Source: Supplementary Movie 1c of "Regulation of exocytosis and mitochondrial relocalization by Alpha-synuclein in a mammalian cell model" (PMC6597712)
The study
The authors express human alpha-synuclein, a protein linked to Parkinson's disease, in RBL-2H3 rat mast cells, and test how its amount and mutations affect stimulated exocytosis of recycling endosomes, used as a stand-in for synaptic vesicles.

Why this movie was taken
It is one of three matching movies (1a empty plasmid, 1b low alpha-synuclein, 1c high). Here the cell was co-transfected with VAMP8-pHluorin and a high dose (25 µg) of wild-type alpha-synuclein plasmid. VAMP8-pHluorin (green) marks recycling endosomes; it is quenched in their mildly acidic interior and fluoresces at neutral pH, as when exposed to the outside medium. Alpha-synuclein itself is not labelled. Single cell, single panel, TIRF microscopy, which images close to the plasma membrane at the coverslip. Thapsigargin (250 nM) is added to stimulate exocytosis; its exact time in this movie is not known. NH4Cl (50 mM) is added later to neutralise all compartments, as a reference for total reporter. Printed clock 0 to 234 s (the supplement says NH4Cl came 300-400 s later, which does not match the clock). Scale bar 10 µm.

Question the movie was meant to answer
How does VAMP8-pHluorin fluorescence near the plasma membrane behave before and after thapsigargin in a cell with high alpha-synuclein?

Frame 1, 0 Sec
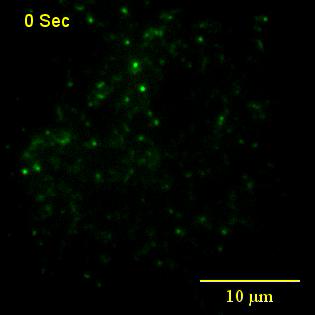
At the base of this mast cell, recycling endosomes carry VAMP8, the vesicle SNARE that pairs with plasma-membrane SNAREs to drive fusion. The pHluorin faces the endosome lumen, where protons pumped in by the V-ATPase quench it. When an endosome fuses, the lumen opens to neutral medium and the reporter brightens; endocytosis and re-acidification then dim it again. Thapsigargin will block the SERCA pump, so the ER leaks its calcium and store-operated channels open, and the resulting calcium rise should promote fusion. The experiment asks how abundant alpha-synuclein, which binds curved, acidic membranes, changes that response. The direction is not obvious: in this same cell line, low expression is reported to inhibit stimulated release and high expression to enhance it (PMC9775087). It is unlabelled, so its presence here is inferred from the transfection.

The cell looks to be at rest, probably before the drug. Scattered puncta, a few of them bright, sit on a very weak diffuse membrane signal, so little unquenched VAMP8 appears to be spread over the basal surface. Because recycling endosomes are only mildly acidic, the puncta are probably incompletely quenched endosomes near the membrane, though surface clusters or a recent fusion would look the same in one frame. The dark areas may lack endosomes, hold well-quenched ones, or lie where the membrane is lifted off the glass.

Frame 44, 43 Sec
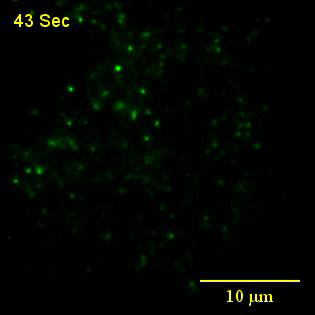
The cell keeps shuffling VAMP8 endosomes at its base without a sustained rise in unquenched reporter. A pair of puncta near one edge persists, as if tethered, while others move, appear or fade. Within the elongated patch next to that pair, a compact spot brightens by about 14 s and is gone by 43 s. Another, in the lower half of the cell, appears by 7 s and stays bright for roughly 30 s before dimming.

Endosomes moving in and out of the thin TIRF layer would explain most of this turnover, probably carried along microtubules and held briefly by cortical actin. Full fusion should instead brighten a spot and let VAMP8 spread into the membrane within seconds. I see no clear spreading or build-up of diffuse surface signal, though brief or fast-retrieved fusions could be missed. The clock carries no drug label, so this looks like the cell's resting traffic and says nothing about how alpha-synuclein affects a stimulated response.

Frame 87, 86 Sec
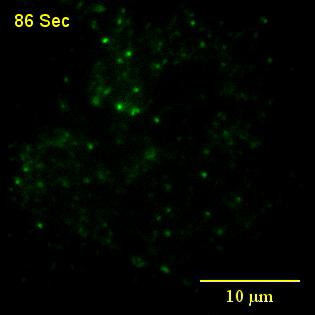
The cell is still exchanging VAMP8 endosomes at its base, but with a small net gain: total signal rises by about a quarter between 43 and 51 s, mainly in the left half, the centre and the upper cluster, then stays level to 86 s. The right half hardly changes. More or less-quenched endosomes near the membrane could explain this, as could closer contact with the glass; no drug label is on the clock. The elongated patch that flashed earlier brightens again: a compact spot is present by 50 s, lasts until about 72 s, when it looks broader, and has sunk into a dim haze by 79 s. Repeated brightening here suggests a favoured docking or sorting site, perhaps a tubular recycling endosome that feeds carriers to the membrane. The final broadening could be VAMP8 spreading after fusion, but an endosome tilting or withdrawing from the TIRF layer would look similar.

In the cluster above, a diffuse structure condenses into a bright punctum by 50 s and holds its place through 86 s, as a docked endosome might. The edge pair, which seemed tethered, loses one member's brightness by 72 s, so any tethering was temporary.

These local changes and the single small step fit basal recycling better than a stimulated response.

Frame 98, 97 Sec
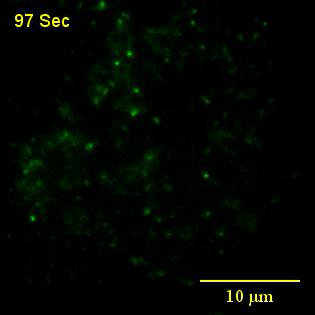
The cell is still recycling at a basal level, and two endosomes leave the upper cluster abruptly. The punctum that had held there since about 50 s dims from 88 s, recovers for about a second at 95 s, then is gone at 97 s. A bright punctum higher in the same region, steady apart from slight drift, dims from 93 s and is lost between 95 and 96 s. Neighbouring puncta stay bright, so a general shift in focus is unlikely. Neither endosome flashes as it goes, apart from that brief recovery, and the membrane around each dims along with it rather than brightening. Full fusion should leave VAMP8 spreading outward, so withdrawal from the TIRF layer or re-acidification explains these losses better; the dimming and recovery suggests axial wobble on a tether.

Elsewhere, a spot appears at the lower edge of the left lobe by 92 s and persists, while the lobe's own signal becomes patchier and slightly more diffuse. Arrivals and losses still roughly balance, as expected of unstimulated recycling.

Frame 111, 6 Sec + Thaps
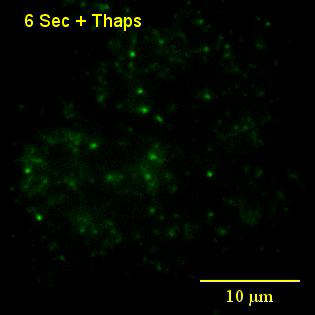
The cell has only just met thapsigargin and still looks much like its resting self. The clock restarts at drug addition, so everything up to 97 s was baseline. Recording is blank around the addition, so the first seconds were not seen and the length of the gap is uncertain.

Many endosomes kept their arrangement, including the right-hand member of the upper pair, the neighbours below it and the isolated punctum in the right half. They are probably held by tethers or cortical actin, and their shared displacement of about 0.4 µm is probably movement during drug addition. Elsewhere, one upper punctum and much of the upper-left patch have faded, while compact spots have strengthened near the centre and at the left edge. The balance is not quite even: the upper-left region loses about a fifth of its signal, but the left lobe gains about 40% and the centre about three quarters, so the base is roughly a fifth brighter overall. Endosomes shifted closer to the glass by the disturbance, or pHluorin recovering during the dark interval, could explain this as well as early fusion; no broad membrane haze has appeared. Six seconds is probably too soon for the ER leak and store-operated entry to build much calcium, so this says nothing yet about alpha-synuclein.

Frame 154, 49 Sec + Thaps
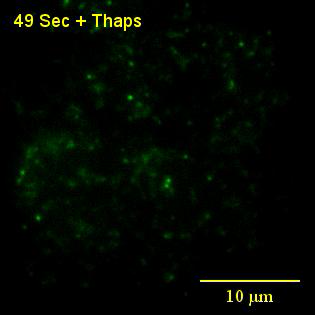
Forty-nine seconds into thapsigargin, the cell still shows no broad exocytic response; endosomes are being exchanged at its base much as before the drug. The small excess of signal seen just after addition fades by about 25 s, then the base slowly regains most of it, with puncta multiplying in the far upper lobe from a very dim start. The strongest local change is central: a bright punctum holds until 20 s, then gives way to haze by 28 s, when a compact spot appears about 3 µm away. That spot could be the same endosome, since the distance suits microtubule transport, or a new arrival. It brightens and resolves into two touching puncta by 42 s, which are still paired but dimmer at 49 s. They stay compact, so docked neighbours or a dividing endosome fit better than full fusion.

Elsewhere, the lower of the upper pair and the punctum beside the left lobe's patch fade, while the patch looks smoother. Fusion could contribute, but so could withdrawal or bleaching. Thapsigargin acts indirectly, through ER leak and then store-operated entry, so calcium probably needs tens of seconds to build. A silent start is therefore expected and is no sign of inhibition by alpha-synuclein.

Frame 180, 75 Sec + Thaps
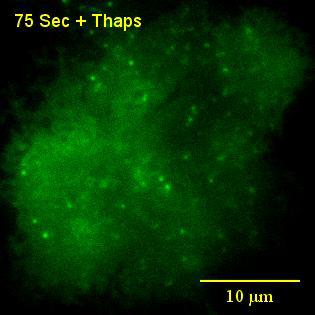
The cell now mounts a broad exocytic response, so the earlier lack of one was delay. Diffuse signal leaves its baseline at about 55 s and has doubled nearly everywhere by 58-60 s. It then climbs fastest in lobes at the cell's margin: an upper-left patch, the left edge and the far upper lobe get halfway through this first rise by about 62-68 s, the centre and right half only at about 73-75 s. Calcium has probably crossed the threshold for SNARE-driven fusion, exposing VAMP8 to neutral medium faster than endocytosis retrieves it.

The gain is mainly a membrane-like haze reaching a fringed cell edge, as expected if VAMP8 spreads after fusion. Flashes 1-2 µm across, lasting about a second, become roughly eight times as frequent as at rest. The upper-left patch flashes at 59 s and again at 62 s, the second flash giving way to a wider haze a second later: the best fusion candidates so far, at the site that brightens earliest. Many puncta persist, including the central pair, now separated, so they have probably not fully fused.

Spreading or closer adhesion to the glass could add signal. NH4Cl is less likely: the label still reads thapsigargin, and the rise is gradual and regional. Abundant alpha-synuclein has not abolished the response; in this cell line high expression is even reported to enhance release (PMC9775087), so inhibition should not be presumed.

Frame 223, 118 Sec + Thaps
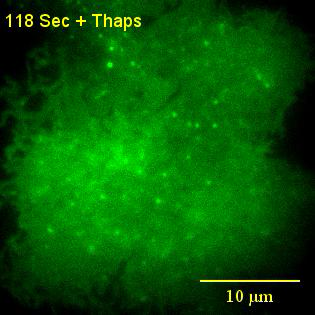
The exocytic response has spread across the whole base, but it comes in steps. After the steep first rise, total signal levels off from about 85 to 105 s, gaining only some 7% while the left lobe dips slightly, so fusion and retrieval nearly balance. A second rise then adds roughly a quarter by 118 s, and wide, brief flashes of reporter become frequent again after being rare in the lull. A second wave of calcium entry could drive this, or a fresh supply of endosomes; calcium is not imaged. The right half and lower right, which started late, keep filling in through the lull. Along the upper-left edge, reporter outlines lacy loops and ruffles, supporting VAMP8 in the plasma membrane itself.

The cell also gains visible footprint at the lower right, so spreading or closer adhesion probably adds signal there. Two narrow clefts stay dark, perhaps folds or membrane lifted off the glass.

Many endosomes remain compact, including a short row right of centre that holds from 96 s, so not every visible punctum fuses. In the central pair, the brighter member gains a halo at 111 s, is a diffuse smudge at 113 s and is gone from its place at 114 s: a fusion candidate, although a compact spot appears about 2 µm away as it goes. High alpha-synuclein thus permits a sustained, stepwise response here.

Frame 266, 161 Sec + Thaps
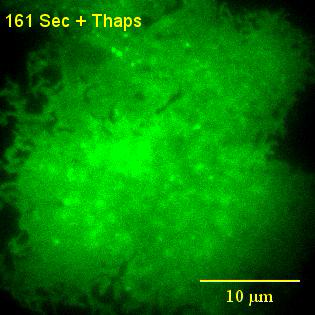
The cell adds more unquenched VAMP8 to its base, again in steps. The second rise runs to about 133 s, the signal then stands still until about 147 s, and a slower third rise adds some 11% by 161 s. Net exocytosis probably paused and resumed, with retrieval balancing fusion between. Flashes 1-2 µm wide that last about a second, one in the left lobe at 142 s and one just right of the central patch at 150 s, are fusion candidates. The diffuse gain now includes the right half, which had lagged, and lacy membrane becomes clearer along the upper-right edge.

The new feature is a central patch about 4 µm wide that intensifies from 132 s and still stands out at 161 s. VAMP8 free in the plasma membrane should disperse from such an area within tens of seconds, so the patch probably needs continued local fusion, trapped reporter, or a less acidic recycling compartment just beneath the membrane. Closer contact with the glass could also contribute, and the display is near saturation there, hiding further gain.

The upper two endosomes draw together from about 1.7 to 0.6 µm while staying bright, so they move without evident full fusion. The row right of centre loses its outermost punctum by 132 s, then thins to one clear spot at 161 s; fusion, withdrawal or the rising haze could explain this.

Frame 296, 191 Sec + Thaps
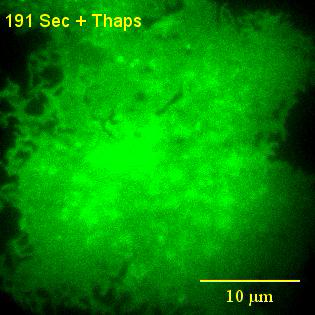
The cell is still gaining unquenched VAMP8, but much more slowly: the whole base rises about 11% in 30 s, under a fifth of the peak pace, and its outline barely changes, so spreading explains little of this rise. The measurable gain is now in the right half and the upper-left, at about 13-15%, while the left lobe adds only about 4% and the lower margin almost nothing. The early-responding left side thus seems close to balance between fusion and retrieval.

The central patch cannot be followed properly because it is at the display ceiling. Its brightest area grows from about 4 to 6-7 µm across, but a general rise around it would also push its rim over the ceiling, so true widening is uncertain. Free membrane VAMP8 should not pile up like this, so a recycling compartment losing acidity or settling nearer the glass is now at least as plausible as focused fusion.

In the lower-left lobe, compact puncta give way to soft patches by 191 s, and similar patches strengthen in the right half. Clefts and edge lace stay sharp, arguing against focus loss; merged endosomes, fused VAMP8 or slightly deeper neutral compartments could explain them.

A spot near the right edge flashes at 166 s and is gone by 171 s, a fusion candidate. The upper pair is one spot from about 165 s: one merged, fused or withdrew.

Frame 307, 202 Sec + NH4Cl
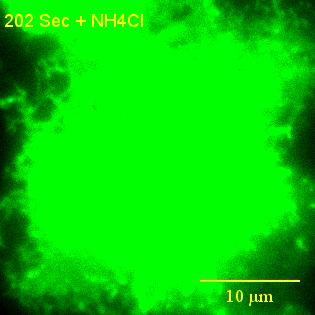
The cell now reveals VAMP8 that was still quenched in acidic compartments, so thapsigargin had not exposed the whole pool. Ammonia crosses membranes and takes up luminal protons, unquenching pHluorin without fusion. Accordingly, nearly the whole central base reaches display saturation, burying the clefts and individual endosomes. Some fusion in the unrecorded gap could contribute; that gap may be longer than the clock implies.

The margins brighten unequally. The upper-left lace gains about half, but the empty glass beside it gains almost as much, so most of that is stray light from neutralised compartments deeper in the cell. The lace probably holds few endosomes, its VAMP8 being mainly surface reporter already at neutral pH. The right and lower-left margins at least double and carry bright spots, so acidic endosomes probably do reach them. How much the centre gained cannot be read.

All sides of the cell, lace included, move about 0.9 µm the same way, so the cell was displaced during solution exchange rather than retracting.

High alpha-synuclein therefore left a response and a quenched reserve. Because the reference is clipped, only a ceiling can be set: thapsigargin had exposed no more than about two thirds of the total signal. The reserve cannot be attributed to inhibition.

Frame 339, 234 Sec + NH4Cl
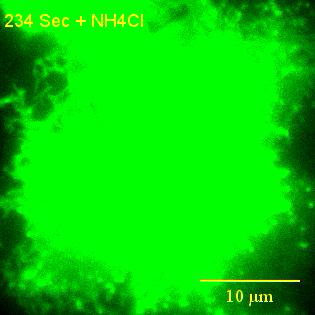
The cell holds its VAMP8 largely in the neutralised state while ammonia is present, but the signal is not static: where it can still be measured it peaks at about 214-217 s and then declines. The central base stays at display saturation, so any further unquenching, fusion or retrieval there is hidden.

Only the margins remain informative. The lower-left fringe and the upper-right edge brighten by about 10% until 216 s, then fall back most of the way by 234 s, and the lower-right margin ends about a tenth below its start. The glow over bare glass rises and falls with them, so this is probably the whole cell's output: ammonia finishing its work on deep or late compartments, then bleaching, a slow focus change or a little proton recovery. Individual puncta in the fringe may be late-neutralising endosomes, new arrivals or surface ruffles, and ammonia makes brightening useless as a sign of fusion.

The lace gaps, left margin and right margin all drift about 0.2 to 0.5 µm back toward the cell's left side, as expected of a cell settling after solution exchange.

The cell thus shows quiet baseline recycling, a delayed but sustained, stepwise thapsigargin response, and a further acidic reserve. How far high alpha-synuclein shaped that response needs unsaturated measurements against control and low-dose cells.

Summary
VAMP8, a vesicle SNARE, helps recycling endosomes fuse with the plasma membrane. Its luminal pHluorin brightens on reaching neutral medium and dims after retrieval and re-acidification. From 0 to 97 s before the drug, the cell exchanged endosomes at its base, with one small gain in signal near 45-50 s; compact puncta appeared, moved and vanished, without clear spreading into the membrane.

The clock then restarts with thapsigargin, which should empty the ER of calcium and open store-operated channels. The cell changed little through 49 s, left baseline at about 55 s, and showed membrane-like signal over most of its base by 75 s. Brief, wide flashes, the best fusion candidates, became several times more frequent. The gain came in steps, with lulls at about 85-105 s and 133-147 s, and was slowing by 191 s, as expected if fusion first outpaced retrieval and then came closer to balance. Not every punctum evidently fused. Closer adhesion and neutralised compartments may have contributed.

From 202 to 234 s, NH4Cl unquenched VAMP8 still held in acidic endosomes, driving the central base to display saturation; signal outside it peaked near 216 s and then fell slightly.

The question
The movie answers this clearly in kind, only partly in amount. VAMP8 fluorescence near the membrane stays low and punctate before thapsigargin (0 and 97 s), remains so for nearly a minute after it, then rises broadly and diffusely (55-75 s) and climbs in steps to 161 and 191 s. The further jump in NH4Cl (202 and 234 s) shows that a quenched reserve remained; with the reference clipped, thapsigargin exposed at most about two thirds of the total.

High alpha-synuclein, inferred from transfection, did not abolish the response in this cell. In the companion movies, the empty-vector cell makes its first clear step only at about 220 s and its main rise at about 305-340 s, and the low-dose cell hardly changes in eight minutes. So the delay here is no sign of inhibition. That ordering fits reports from this cell line that low expression inhibits and high expression enhances release, although the rate of single fusion events at high expression stayed below control (PMC9775087). One cell per condition, clipped references and blank intervals around each addition prevent a quantitative comparison.

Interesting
1. The cell builds a bright central VAMP8 patch, about 4 µm wide by 147-161 s. It could be a recycling compartment losing acidity or approaching the membrane, or focused fusion. The patch is certain; its later widening is not, because it is at the display ceiling, and its cause is unknown. A brief acidic wash should quench only surface reporter; a pH-insensitive tag on VAMP8 would reveal movement.

2. The response climbs first in lobes at the margin: upper-left patch, left edge and far upper lobe are halfway through the first rise by 62-68 s, centre and right half at about 73-75 s, lower right later still. Local calcium entry, endosome supply or adhesion could set this order. High alpha-synuclein is reported to disperse recycling endosomes toward the periphery (PMC9775087), which might help, but this movie cannot test it. I am fairly sure of the order, unsure of the cause. Calcium imaging with a membrane dye would separate these, and show whether the steps follow calcium.

3. The cell margin shows lace with round gaps, clear from about 90 s and persisting in NH4Cl. These could be ruffles, macropinocytic cups or lifted membrane; moderate confidence in the structure, low in its identity. They may predate the drug but lack visible reporter. Actin and membrane labels, with dextran uptake, would test this.

